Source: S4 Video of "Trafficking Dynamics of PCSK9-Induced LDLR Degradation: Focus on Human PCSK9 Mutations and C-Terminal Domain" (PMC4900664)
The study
PCSK9 is a secreted protein that binds the LDL receptor (LDLR) and lowers its level in liver cells. The authors fuse fluorescent proteins to PCSK9 and LDLR, follow both by live confocal microscopy in cultured cells, and compare normal PCSK9 with natural mutants and truncated forms.

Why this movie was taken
It tests the role of the PCSK9 C-terminal domain (CTD). Human hepatoma HepG2 cells were co-transfected with LDLR-EGFP (green) and PCSK9 lacking the CTD, tagged with mCherry (PCSK9-ΔCTD-mC, red); a companion movie shows full-length PCSK9. Four panels: green top left, red bottom left, green and red merged bottom right (overlap looks yellow or orange); the top right panel is black in the first and last frames and its channel is not explained. Imaging began about 16 h after transfection (the main text says 18 h), one image every 5 min for about 16 h; the printed clock runs from 0.0 to 15.9 h. Scale bar 10 µm.

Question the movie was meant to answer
When PCSK9 lacks its CTD, where in the cell do it and LDLR go over time, do they overlap, and does the amount of LDLR signal change?

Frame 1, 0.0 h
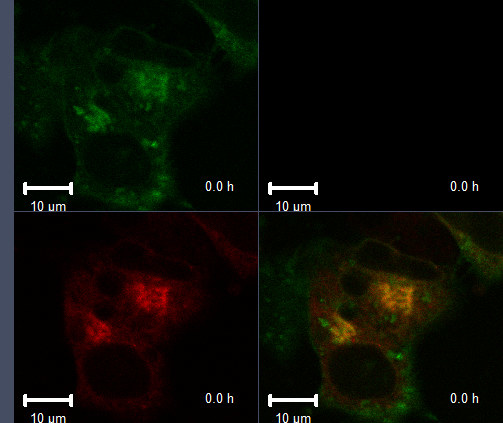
HepG2 liver cells normally make LDLR in the ER and send it through the Golgi to the plasma membrane, where it captures LDL, enters endosomes, releases its cargo in the acidic lumen and recycles. PCSK9 travels the same secretory route, cleaves itself in the ER and is secreted. From other work, its catalytic domain grips the receptor's EGF-A repeat, more tightly at low pH, and the complex goes to lysosomes instead of recycling (PMC3886665); binding can also begin inside the cell. The truncated protein keeps the catalytic domain but lacks the C-terminal domain, so the experiment asks whether meeting LDLR is enough to destroy it.

At the start, both proteins are already expressed and share two compact, ribbon-like clusters, probably Golgi stacks. One lies beside a large round nucleus and the other below an elongated nucleus with a smaller signal-free region next to it, so two cells are probably in contact, although no border shows yet. PCSK9-ΔCTD-mC also fills the cytoplasm in a diffuse haze and encircles these nuclei, as expected for ER, so the truncated protein apparently reaches the Golgi. LDLR-EGFP additionally occupies puncta and peripheral patches with little mCherry, perhaps endosomes or receptor near the surface. A neighbouring cell shows LDLR with PCSK9 at background level, a useful comparison. Overlap at this resolution shows a shared compartment, not binding, and one frame cannot reveal degradation.

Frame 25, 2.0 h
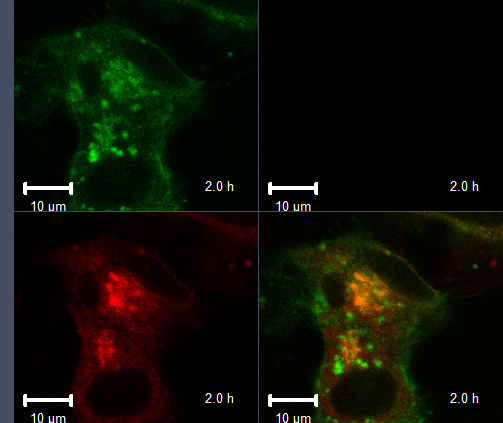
LDLR is moving into post-Golgi carriers or endosomes that hold little PCSK9-ΔCTD, and the receptor shows no sign of decline. From about 0.3 h, discrete LDLR-EGFP puncta become more numerous. By 1.3 to 2.0 h they are larger and brighter, many gathered beside the lower Golgi-like cluster and along the nucleus. LDLR also traces the cell edge more clearly, consistent with delivery to the surface followed by uptake, although individual trips cannot be followed here.

PCSK9-ΔCTD brightens in the two Golgi-like clusters but otherwise keeps its ER-like haze, and the puncta show almost no mCherry. mCherry tolerates acid well, so quenching is an unlikely reason. More probably the truncated protein parts from LDLR at or after the Golgi and is secreted, or enters endosomes in amounts too small to see. Sharing the Golgi has therefore not visibly committed LDLR to destruction. Continued synthesis could still hide some degradation, and a focus shift could account for part of the brightening.

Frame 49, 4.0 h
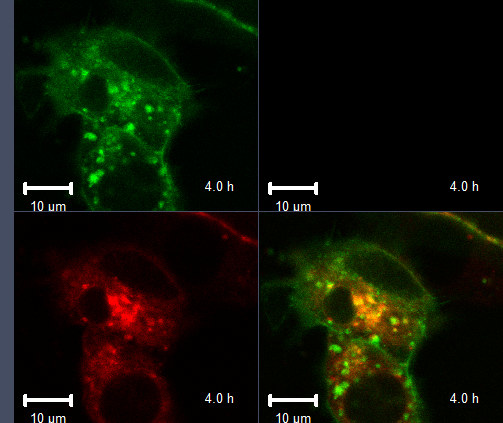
LDLR keeps accumulating in endosome-like compartments and at the cell surface, with no sign of net loss. By 4.0 h its puncta are larger and more scattered, so the ribbon-like Golgi clusters stand out less among them. The clusters themselves do not empty: LDLR holds steady in the lower one and rises in the upper one, so synthesis is still feeding the Golgi at least as fast as receptor leaves. From about 2.5 h LDLR outlines a contact between the two clusters, confirming that they belong to two touching cells.

PCSK9-ΔCTD goes on building up in the upper cell's Golgi region but becomes slightly weaker and more diffuse in the lower one, through export or a focus change. The separation is incomplete: by 4.0 h a few small puncta in the upper cell carry both proteins, although most large LDLR puncta still hold little mCherry. LDLR haze begins to veil the upper cell's elongated nucleus, probably because membrane above or below it enters the plane. Both proteins also sharpen along the edge of a separate neighbour. Secreted PCSK9-ΔCTD may be binding surface LDLR there, but that cell could be making its own.

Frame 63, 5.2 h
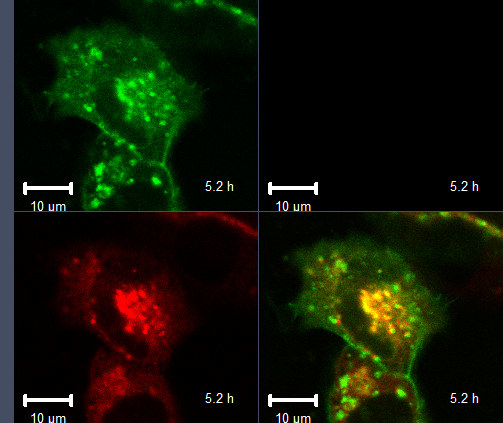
The upper cell now holds LDLR and PCSK9-ΔCTD together in one compact juxtanuclear cluster, with no visible loss of receptor. From about 4.4 h the cluster tightens, and by 5.2 h it looks like closely packed puncta, many carrying both proteins. Golgi with budding carriers could produce this, as could endosomes or lysosomes gathering near the microtubule-organising centre; no organelle marker separates them. This weakens my view that the proteins largely part after the Golgi, at least in this cell. The lower cell still keeps large LDLR puncta with little mCherry, so sorting differs between cells or compartments.

The upper cell's nuclear profile also changes: the elongated signal-free region fills with LDLR haze while the smaller one beside it enlarges and, by 5.2 h, curves round the cluster as a crescent rimmed by ER-like PCSK9-ΔCTD. This is what one folded nucleus curled around the Golgi and centrosome would look like, although two nuclei or a focus shift could contribute, so brightness changes here are unreliable. Both proteins also mark spots along the cell–cell contact, and the neighbour's edge becomes beaded, perhaps through surface clustering or uptake.

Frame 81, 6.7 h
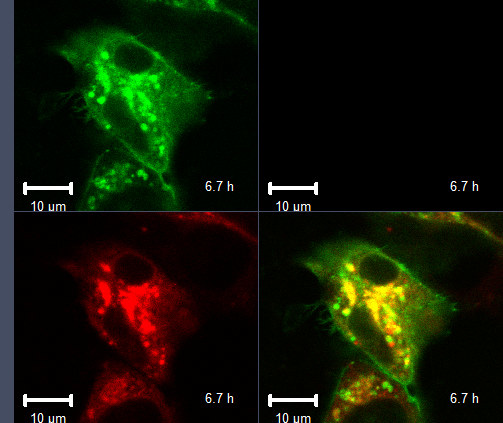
The upper cell is gathering LDLR and PCSK9-ΔCTD into larger shared compartments, still without visible loss of receptor: LDLR signal over the whole field is now roughly 2.5 times its starting level, against nearly twice for PCSK9-ΔCTD. The tight juxtanuclear cluster loosens after about 5.7 h into a band between and alongside two signal-free ovals. From about 6.2 h a second group of large puncta carrying both proteins brightens at the cell's other flank. Round, swollen bodies this size suit late endosomes or lysosomes better than Golgi, probably growing by fusion, though no marker confirms it. If they are lysosomes, receptor is arriving faster than it is destroyed, or EGFP is outlasting it. The lower cell's puncta also become smaller and more mixed, so the contrast between cells is weakening.

The crescent around the cluster is continuous at about 5.3 h and appears as two separate ovals, each rimmed by ER-like PCSK9-ΔCTD, from 5.6 h. The plane probably now cuts the two arms of one curved or lobed nucleus, although two nuclei are not excluded. LDLR still outlines the surface, including thin fibres left by 6.7 h where one margin draws back.

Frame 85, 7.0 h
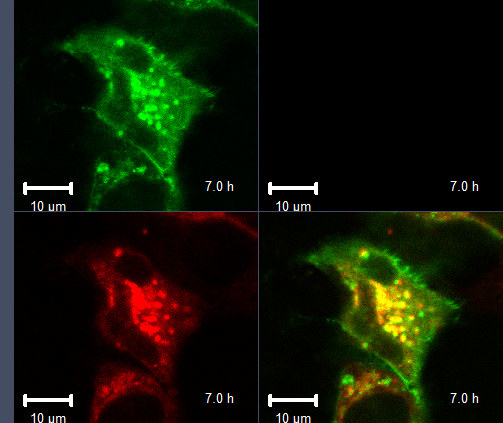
The upper cell is redistributing its LDLR and PCSK9-ΔCTD together, with most of the large shared compartments now in one group beside the nucleus. The flank group thins from about 6.7 h, and by 7.0 h only a narrow streak and a few puncta remain there, while the trail toward the lower cell has also largely gone. The central band resolves into separate round bodies, most carrying both proteins, as expected if endosomes or lysosomes are drawn inward along microtubules. Images 5 min apart cannot prove that route, and a focus shift could remove the flank group, so its loss is not evidence of degradation: the central LDLR stays bright.

LDLR also marks short spikes along the free margin by 7.0 h, probably receptor-bearing microvilli or filopodia. The lower cell keeps LDLR clumps with little mCherry, so its sorting still differs.

The lower nuclear oval now appears as two dim regions, again as expected if the plane crosses a folded or lobed nucleus.

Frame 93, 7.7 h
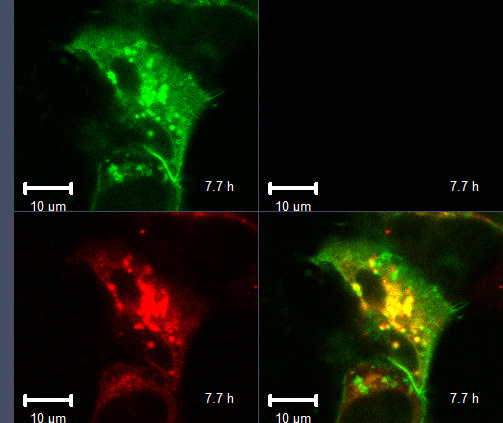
The upper cell is changing shape while its shared LDLR and PCSK9-ΔCTD compartments crowd more tightly together. Its margin facing the lower cell fades into out-of-focus haze from about 7.2 h, and part of the contact line goes with it, leaving a shorter, brighter LDLR-rich strand. The cell has probably pulled in or lifted that edge, as contractile actomyosin would do.

The round bodies merge into a dense mass by 7.6 h. Close packing, clustering near the microtubule-organising centre or fusion could all explain this. A large body carrying both proteins sits near the contact at 7.2 to 7.3 h and is gone from this plane by 7.4 h; it may have moved, so its loss does not show degradation. Central LDLR stays bright, and the lower cell's LDLR clumps still hold little mCherry.

By 7.7 h two signal-free ovals flank the mass, the lower one faintly rimmed by PCSK9-ΔCTD, which fits the two arms of a curved nucleus around the mass, or two nuclei.

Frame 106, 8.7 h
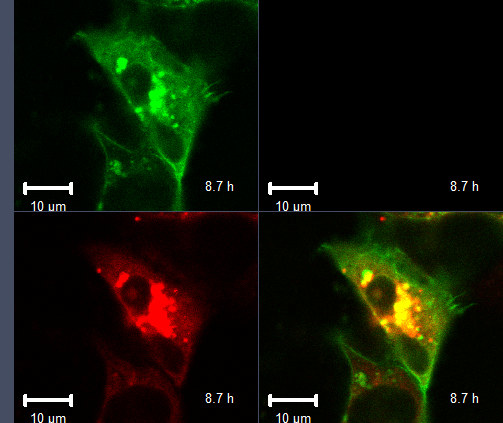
The upper cell is concentrating its LDLR and PCSK9-ΔCTD into fewer, denser shared compartments, and receptor still persists there. The scattered puncta between the central mass and the lower nuclear oval largely disappear by 8.4 h as the mass tightens, probably by inward transport or fusion. A second body on the far side of the upper oval enlarges and persists. By 8.2 and again at 8.7 h, LDLR-rich and PCSK9-rich parts lie side by side in it, suggesting docked vesicles or separate domains rather than complete mixing.

The lower cell's LDLR clumps shrink and dim, but its PCSK9-ΔCTD haze fades in parallel. Because its margin also sharpens into a pointed, LDLR-lined edge, reshaping or focus explains this better than degradation of receptor. LDLR now outlines the two cells' facing margins separately, with a signal-poor gap between them, so part of the contact has probably opened.

A shared body reappears near the contact at 7.9 h. A dim round spot crosses the lower oval at 8.2 h and the upper one at 8.7 h; such spots come and go between images, and the lower carries both proteins, so they are probably endosomes passing just above or below the nucleus, not nucleoli.

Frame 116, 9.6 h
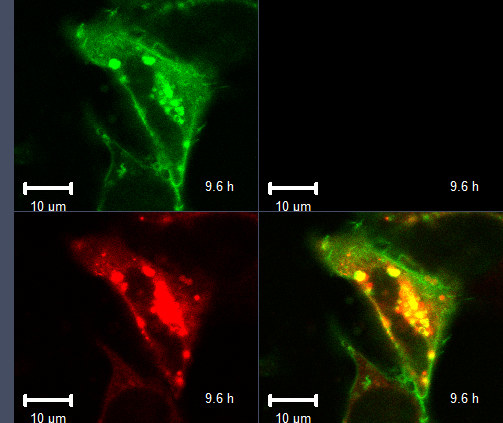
The upper cell is spreading its dense LDLR and PCSK9-ΔCTD mass back into separate compartments, so the earlier tightening was at least partly reversible packing rather than complete fusion. By 9.6 h LDLR shows many round bodies there, some with brighter rims, as expected if receptor stays on the limiting membrane of swollen endosomes or lysosomes. Both proteins also fill two large bodies flanking the upper nuclear region, and puncta reach the tip near the lower cell. From 8.9 h PCSK9-ΔCTD-rich bodies line the long margin, probably squeezed between nucleus and surface.

The central LDLR is slightly less intense, by under a tenth, while mCherry stays strong, but dispersal or focus could explain this as well as degradation. LDLR-marked folds on the free margin suggest ruffling. The lower cell's LDLR clumps fade and partly reappear, so their earlier dimming was probably not steady loss.

The two signal-free ovals now run together along the long margin, as expected for one lobed nucleus, although overlapping nuclei would also fit.

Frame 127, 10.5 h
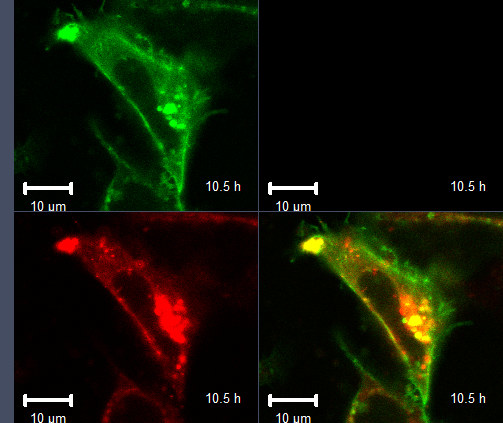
The upper cell is sending LDLR and PCSK9-ΔCTD outward together, reversing the earlier inward gathering. The two large bodies flanking the nucleus at 9.6 h lie closer to the far tip by 9.8 h, reach it by 9.9 h and form one plug by 10.0 h. A net 11 to 13 µm in about 20 min is well within reach of kinesin-driven late endosomes or lysosomes, which move faster but pause often; cytoplasmic flow could contribute. The plug, about 15 µm² in section, stays bright in both proteins through 10.5 h, with LDLR-lined spikes around it. Docking before release is possible, but no release is visible.

In the central mass, brightly LDLR-labelled bodies become fewer: their area roughly halves, mostly by 9.9 h, while PCSK9-ΔCTD still fills the mass and average LDLR there falls only slightly. Because LDLR-rich bodies are moving to the tip at the same time, export could account for some of this drop. Lysosomal destruction of LDLR-EGFP, acid quenching or focus could contribute, but the movie does not single them out. Surface LDLR persists, so overall depletion is not evident.

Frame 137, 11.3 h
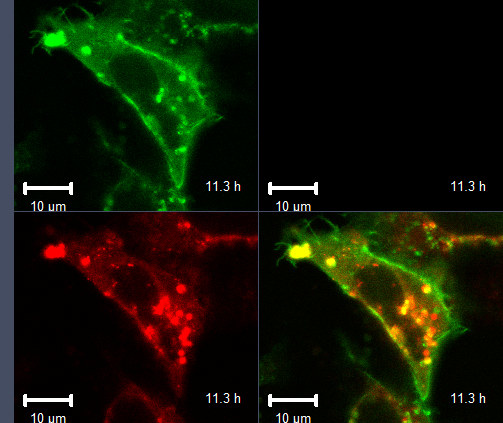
The upper cell is dispersing its central PCSK9-ΔCTD mass into separate round bodies, slowly from about 10.8 h and most clearly by 11.3 h, so much of that mass was packed endosomes or lysosomes rather than one fused organelle. A body rich in both proteins stands at the mass's nuclear edge at 10.9 h and over the nucleus at 11.0 h; two lie on the long margin by 11.1 h, move toward the tip by 11.2 h, and only one remains behind the plug at 11.3 h. The central mass is therefore probably supplying the tip, with bodies crossing above or below the nucleus and the other one joining the plug.

LDLR in the main group continues to fall: its brightly labelled area shrinks by about two thirds from 10.5 h, and many central bodies hold strong PCSK9-ΔCTD with weak LDLR. Departure of LDLR-rich bodies explains part of this; local degradation, EGFP quenching or focus may add to it. Several bodies still retain LDLR, and surface LDLR stays clear, so receptor is not lost from the cell as a whole.

The neighbour beyond the free margin also gains puncta from 11.1 h, some carrying both proteins and others mainly LDLR. Uptake from its surface could explain this, but so could its cytoplasm spreading or shifting into focus.

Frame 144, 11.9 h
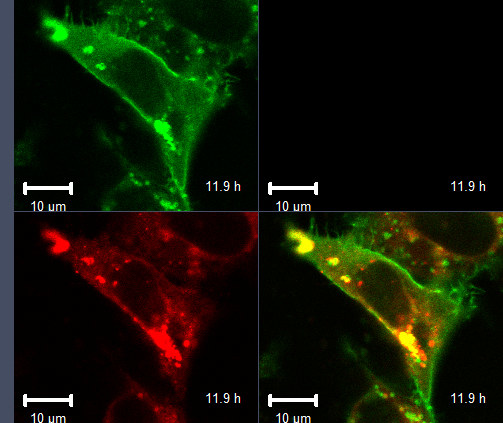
The upper cell is regathering its dispersed LDLR and PCSK9-ΔCTD compartments, this time against its long margin, on the lower cell's side of the nucleus. The central bodies shift toward that side by 11.5 h, form a string by 11.7 h and pack into a dense mass by 11.9 h, probably through microtubule transport and crowding as the cell reshapes. LDLR is bright again in a compact part of the mass, about a quarter of it, with PCSK9-rich, LDLR-poor bodies around it. The low LDLR at 11.1 to 11.8 h was therefore not a permanent loss from the whole group, although new arrivals, packing or bodies entering the plane could mask degradation.

At the far tip, the plug lengthens inward at 11.4 h as the body behind it disappears, suggesting that it joined the plug; by 11.9 h the plug shows two lobes. No release is visible. The upper cell's nucleus now shows as one large oval in this plane.

The free corner replaces its pointed spike with LDLR-marked loops and filopodia, as in active ruffling. The neighbour's ER-rimmed nucleus enters view from about 11.5 h, so its puncta probably appeared earlier through spreading or focus rather than fresh uptake; many still carry LDLR without PCSK9-ΔCTD.

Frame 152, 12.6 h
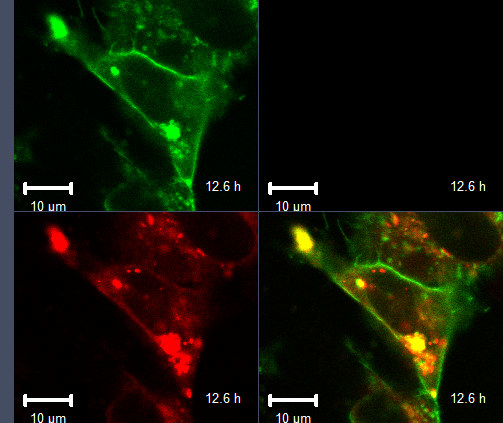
The upper cell is withdrawing its body from the far tip, leaving the LDLR and PCSK9-ΔCTD plug at the end of a narrowing stalk. Its broad cytoplasm there thins after 12.3 h, and by 12.5 h a dim neck joins the plug to a body drawn close around the nucleus, as in actomyosin-driven retraction, although part of the neck may have lifted out of focus. The plug stays in separate lobes through 12.3 h and looks like one compact oval by 12.5 h, so it is probably packed compartments rather than one fused organelle. A cluster carrying both proteins lies just behind it at 12.2 h and is gone from there by 12.3 h; it may have joined the plug. No release is visible.

At the opposite end, a dense core keeps both proteins bright, while neighbouring round bodies hold strong PCSK9-ΔCTD but weaker LDLR by 12.5 h. Local degradation, acid quenching of EGFP or unequal sorting could each explain this. Surface LDLR persists, so net loss remains unproven. The free corner's filopodia lengthen at 12.2 h and stay through 12.5 h; they thin only in the last image, too briefly to show that ruffling has stopped.

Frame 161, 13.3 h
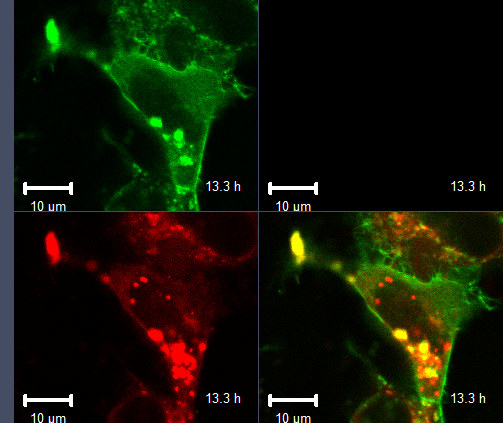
The upper cell is loosening its dense LDLR and PCSK9-ΔCTD core into separate round compartments, so the core was again mainly packed endosomes or lysosomes. The core breaks up gradually from 12.8 h; by 13.3 h several bodies bright in both proteins lie apart, one along the long margin. Among them, and as nearly stationary small puncta around the nucleus, PCSK9-ΔCTD persists with no LDLR above its surroundings. Those could be mature lysosomes where LDLR-EGFP was degraded or quenched, or bodies that never received it; in lysosomes mCherry can also be cut from its partner and persist alone (PMC3931630), so the signal need not be intact PCSK9-ΔCTD. Bright LDLR elsewhere argues against wholesale loss.

The stalk thins into a beaded thread, with bodies carrying both proteins at its base and along it by 13.3 h. Their direction is unclear, and the plug remains attached, with fine LDLR-marked spikes suggesting retraction fibres.

The free margin bows inward beside a round, LDLR-poor body in the neighbour that is separate from that cell's larger nucleus, probably as tension or contact changes, and branched LDLR-marked processes cross between the cells. Filopodia persist at the free corner, so ruffling continues.

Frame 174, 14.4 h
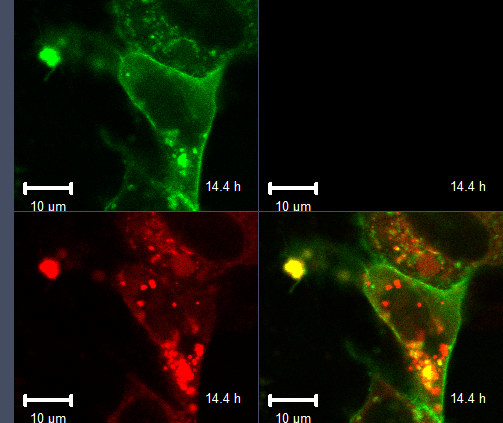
The upper cell is settling against its neighbour while its main compartment group begins to lose LDLR. The lace of LDLR-marked processes between the cells, still clear at 13.7 h, gives way to a smooth, LDLR-rich contact line by 14.4 h, and the free corner's filopodia disappear by 14.1 h. Adhesion probably zipped the membranes together, though focus may contribute.

The long-margin body joins the main group by 13.5 h. That group packs tightly until 13.8 h, then spreads toward the lower end. Its LDLR signal falls by about a fifth from 13.4 h while PCSK9-ΔCTD changes little, and by 14.4 h LDLR is bright in one large body and several small ones, while PCSK9-ΔCTD fills many more. PCSK9-ΔCTD puncta around the nucleus barely move for an hour and stay LDLR-poor, which suits tethered, mature lysosomes, but degradation, EGFP quenching or absence of receptor remain indistinguishable. Surface LDLR still argues against wholesale loss.

The plug rounds up early, keeping both proteins, while its stalk blurs out of focus; any remaining connection is uncertain. In the neighbour, the round body gains diffuse PCSK9-ΔCTD signal, nearly threefold since 13.0 h, without matching LDLR enrichment. It is possibly a vacuole or other large compartment collecting mCherry, though a focus change adds to the rise.

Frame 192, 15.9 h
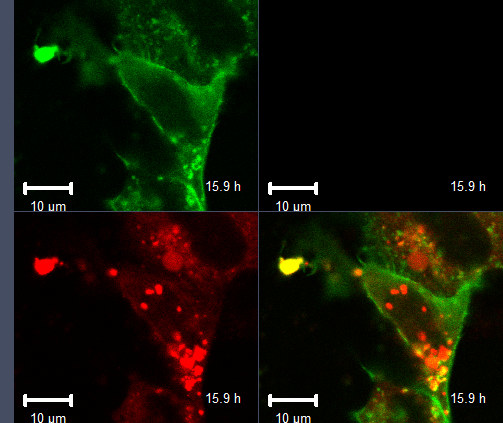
The upper cell's main endosome or lysosome group loses more of its LDLR signal while keeping PCSK9-ΔCTD. LDLR is still bright in several large bodies at 14.7 h, shrinks to fewer by 15.2 h, and remains mostly as faint puncta at 15.4 to 15.7 h; by 15.4 h its average there is about 30% below the 13.4 h level, against about 10% for PCSK9-ΔCTD. By 15.9 h LDLR partly returns as small rings around mCherry-containing bodies, suggesting receptor on their limiting membranes. Lysosomal degradation, EGFP quenching in acidic lumens or receptor exit could explain the decline. Focus and bleaching are less likely as the main cause, because the same bodies stay bright in mCherry and surface LDLR does not fade.

The nuclear-side PCSK9-ΔCTD puncta stay put. LDLR-bearing bodies pass near them at 14.7 to 14.9 h without lasting LDLR gain there, again suggesting mature lysosomes. The plug keeps both proteins but becomes angular, and a PCSK9-ΔCTD body sharpens at the stalk's base.

After nearly 16 h, extensive co-trafficking coexists with persistent surface LDLR. Meeting truncated PCSK9 has not caused obvious wholesale receptor loss, which fits other evidence that degradation needs the CTD (PMC3886665). Intracellular degradation, however, is reported not to need the CTD's M2 module (PMC9816786), and ongoing synthesis prevents proof here.

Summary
LDLR normally travels through the ER and Golgi to the surface, enters endosomes and recycles; full-length PCSK9 diverts it to lysosomes. At 0.0 h, in two touching cells, LDLR and PCSK9-ΔCTD share Golgi-like clusters, while PCSK9-ΔCTD also shows an ER-like haze. By 2.0 h LDLR fills endosome-like puncta holding little PCSK9-ΔCTD. From 4.0 to 6.7 h, the upper cell accumulates large compartments carrying both proteins, probably late endosomes or lysosomes, while the lower cell sorts them less completely together. These compartments then repeatedly pack and disperse, probably through microtubule transport and changes in cell shape. Some reach the far tip at about 10.0 h and form a plug, left on a stalk as the cell retracts from 12.3 h. LDLR-bright bodies in the main group dwindle from 9.9 to 11.8 h, partly because such bodies leave for the tip, and are bright again in part of it by 11.9 h. From about 13.4 h LDLR there falls by roughly 30% by 15.4 h while PCSK9-ΔCTD falls by about 10%. At 15.9 h many PCSK9-ΔCTD bodies hold little LDLR, yet surface LDLR remains clear.

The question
The movie answers partly. It clearly shows where the proteins go: both occupy the Golgi-like region (0.0 h) and later large endosome- or lysosome-like bodies (6.7, 9.6 and 11.9 h), with strong overlap, while LDLR dominates the surface. LDLR signal over the field rises about 2.5-fold by 6.5 h, then stays high, ending about a fifth below its peak. In the companion full-length movie, the tracked cell's average LDLR instead falls by about half between 2–3 h and 16 h, and PCSK9 by about a fifth. That contrast fits a CTD needed for efficient degradation, but rests on single cells with different brightness. Surface LDLR alone proves little: it also persists in the companion movie of the gain-of-function D374Y mutant. Synthesis, saturated brightness and few cells prevent measuring turnover; overlap does not prove binding, and mCherry in lysosomes may be free of its partner (PMC3931630).

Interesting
First, the retracting cell leaves a plug, steady at about 15 µm², that stays bright in both proteins at 15.9 h while the main group loses LDLR. Its compartments may be cut off from lysosomal maturation, or the fragment may be shed. The contrast is clear, though saturation could hide modest loss; separation is uncertain. Z-stacks, a membrane dye and photobleaching across the stalk would test it.

Second, LDLR rings surround PCSK9-ΔCTD bodies at 9.6 and 15.9 h, while nearly stationary bodies lack visible LDLR. Receptor may stay on limiting membranes before inward sorting or recycling. If EGFP sits on LDLR's cytosolic tail, as is usual, acid quenching would first require inward budding. I am moderately confident; LAMP1 labelling, bafilomycin and electron microscopy could distinguish these.

Third, early LDLR puncta exclude PCSK9-ΔCTD, but later compartments share it, sooner in the upper cell. The full-length movie also shows LDLR puncta poor in PCSK9 at 2 to 4 h and more shared bodies later, so losing the CTD probably does not cause the early separation. Expression level or slow PCSK9 accumulation might set it. Confidence is low with so few cells; inducible expression, Rab markers and secreted-PCSK9 blocking antibodies would help.

